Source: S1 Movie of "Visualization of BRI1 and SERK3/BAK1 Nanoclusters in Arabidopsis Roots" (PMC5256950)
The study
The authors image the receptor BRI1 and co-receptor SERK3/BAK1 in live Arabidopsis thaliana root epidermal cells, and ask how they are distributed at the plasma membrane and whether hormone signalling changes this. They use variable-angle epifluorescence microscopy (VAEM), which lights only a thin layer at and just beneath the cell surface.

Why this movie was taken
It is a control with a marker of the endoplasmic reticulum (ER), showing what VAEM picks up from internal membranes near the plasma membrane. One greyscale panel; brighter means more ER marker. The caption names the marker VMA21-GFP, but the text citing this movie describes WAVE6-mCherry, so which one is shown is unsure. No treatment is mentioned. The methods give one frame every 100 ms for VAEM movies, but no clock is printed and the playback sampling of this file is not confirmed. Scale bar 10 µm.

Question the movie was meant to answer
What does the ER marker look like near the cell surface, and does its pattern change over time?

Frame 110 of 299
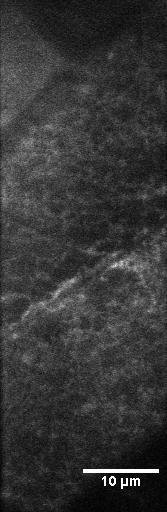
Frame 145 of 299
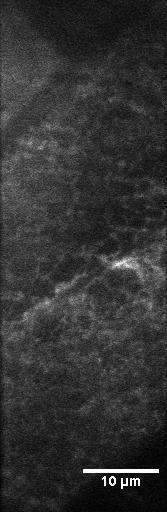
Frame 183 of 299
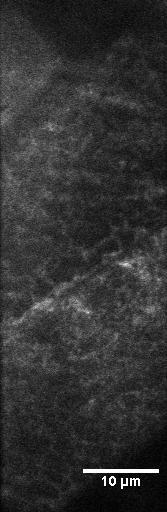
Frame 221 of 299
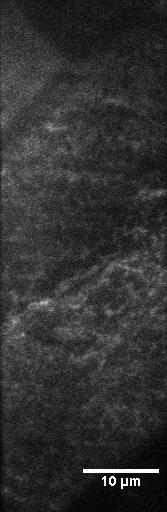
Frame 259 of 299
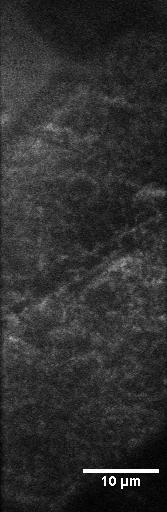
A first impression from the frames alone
Two ER patches empty together, then the tubule course between them brightens. Seen: at frames 183-188 there are two bright accumulations about 5-6 µm apart in the same cell, the arch patch and the side segment. Both are faint by frame 196. By frames 205-213 a continuous rim running between the two sites has become the brightest ER around the dark area. Inference: membrane or luminal content from two cisternae could have drained into the tubule joining them, which would make the pair a coupled unit. The notes describe each fading separately. A local change in depth could produce the same sequence.

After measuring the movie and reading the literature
Two ER patches fade, then a tubule brightens
Once, in one Arabidopsis root cell, two bright patches of endoplasmic reticulum faded about five frames apart and an already existing tubule course between them then brightened; whether anything passed from the patches into the tubule is untested, and the measurements do not support joint emptying.

First, what cannot be decided. Drainage needs a tracer (photoactivated ER) and exclusion of depth change needs a z-stack; neither exists. No other movie of the paper shows ER by caption, so everything rests on 1 event in 1 cell.

What is seen. At frames 183-188 the lower cell holds two bright ER patches about 8 µm apart. Both fade and the tubule course between them brightens, well above noise, while the upper cell and bottom area are flat and lateral drift is under 0.2 px. The first reader's wording needs correction: the side half-falls at frame 187 and the arch at 192.6, intervals well apart; the side loses only about 30% above background; and the rim pre-exists as a faint ridge.

Does the rim receive the patches' content? Rim gain is 37% of patch loss at first, 62-71% later, with comparable changes elsewhere in the cell. Of 2 arch falls, 1 was followed by a rim rise; the other, larger one (frames 147-175) was followed by a slight rim fall. Both side falls were followed by a rim rise, one of them only 5-6%. Whole-movie detrended correlations show no stable coupling. The strong anticorrelation over 178-200 changes sign in the neighbouring windows. So the coupled-unit reading is not supported, though sequential, leaky drainage is not excluded.

Two results went against my own first reading. The arch's apparent retreat away from the rim does not survive a column-by-column fit: the slope interval includes zero, and the right limb gains nothing. And the honeycomb, measured without the rim, loses about 6-9% of its sharpness at 192-205 and recovers by 213, in step with the patches fading and the rim brightening. I therefore raise a local depth change to about 22%; faster motion could blur the averages too. The opposite arch-side trends at 147-175 (r -0.98) also leave room for exchange.

I commit to ordinary remodelling without a special link, about 60%. This mechanism is inferred. The source paper says only that the ER is mobile and moves rapidly and directionally; S1 Fig B is a static sum of 40 frames, and Figs 1, 3 and S4 show no ER marker. The nearest opened paper, PMC7094074, already states that plant cisternae can merge with or collapse into tubules and junctions; PMC4033215 states rapid interconversion, and that flow and remodelling need separate measurements. What is left is a single paired timing with no tested cause.

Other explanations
Local depth change or tilt of the cortical cytoplasm (about 22%, raised). For: rim-free honeycomb loses ~6-9% sharpness at 192-205 while the arch fades and recovers as the rim brightens; no z data. Against: upper cell flat and sharp, falls staggered, deep area nearly unchanged. Faster network motion would also blur the 9-frame averages.
Partial transfer from the arch only (about 10%). For: upper rim step at 195.9 is near in place and time. Against: no moving front in the kymograph; 1 of 2 arch falls without rim rise.
Drainage of both patches into the rim as a coupled unit (about 7%). For: order, proximity, short-window anticorrelation, gain/loss up to 0.71. Against: lag, incomplete emptying, initial gain/loss 0.37, no stable correlation. Sequential drainage with leakage elsewhere is not excluded.
Whole-field focus, drift, bleaching, repeated frames (<1%): excluded by checks.

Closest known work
Nearest: PMC7094074 (opened in passages): plant cisternae merge, split and reshape, and 'can rapidly merge with other tubules and three-way junctions or may collapse into these various components'. Same: patches giving way to tubules. Left over: one unrepeated pair with a 5-frame lag; nothing established as new.
PMC4033215 (opened): ER rapidly interconverts between tubular and cisternal forms; flow must be measured by FRAP or photoactivation, apart from remodelling.
PMC6395764 (opened): expansion, contraction and reshaping of cisternae, optical flow.
PMC5853952 (opened): luminal flow by FRAP separated from remodelling, half-times 0.5-5 s.
PMC11643642 (opened): model of peripheral sheet contraction driving luminal flow in mammalian ER; nearest to the drainage idea, not plant, no patch pair.
PMC13193348 (opened): VAEM of Arabidopsis cisternae and tubular matrices. PMC5216105 (opened): review. PMC2814503 not available.

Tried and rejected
Withdrawn from my first draft: that the arch retreats away from the rim. Five columns half-fall in order (189.9, 192.6, 192.6, 195.0, 197.1) but the sixth gives 185.6 and the slope interval includes zero (-0.056 to 0.39 frames/px); strip intervals overlap; the centroid returns to x=136.6 by frame 202; the right limb gains nothing as the arch fades, 81 then 73. Also withdrawn: unchanged local sharpness.
Short-window correlation (-0.84, -0.90) rejected as proof of transfer because it changes sign in neighbouring windows. Conserved intensity among the three: not found with two background treatments. Newly formed rim: rejected. The 1-in-1342 count used thresholds set after seeing the event, so it is not a p-value.

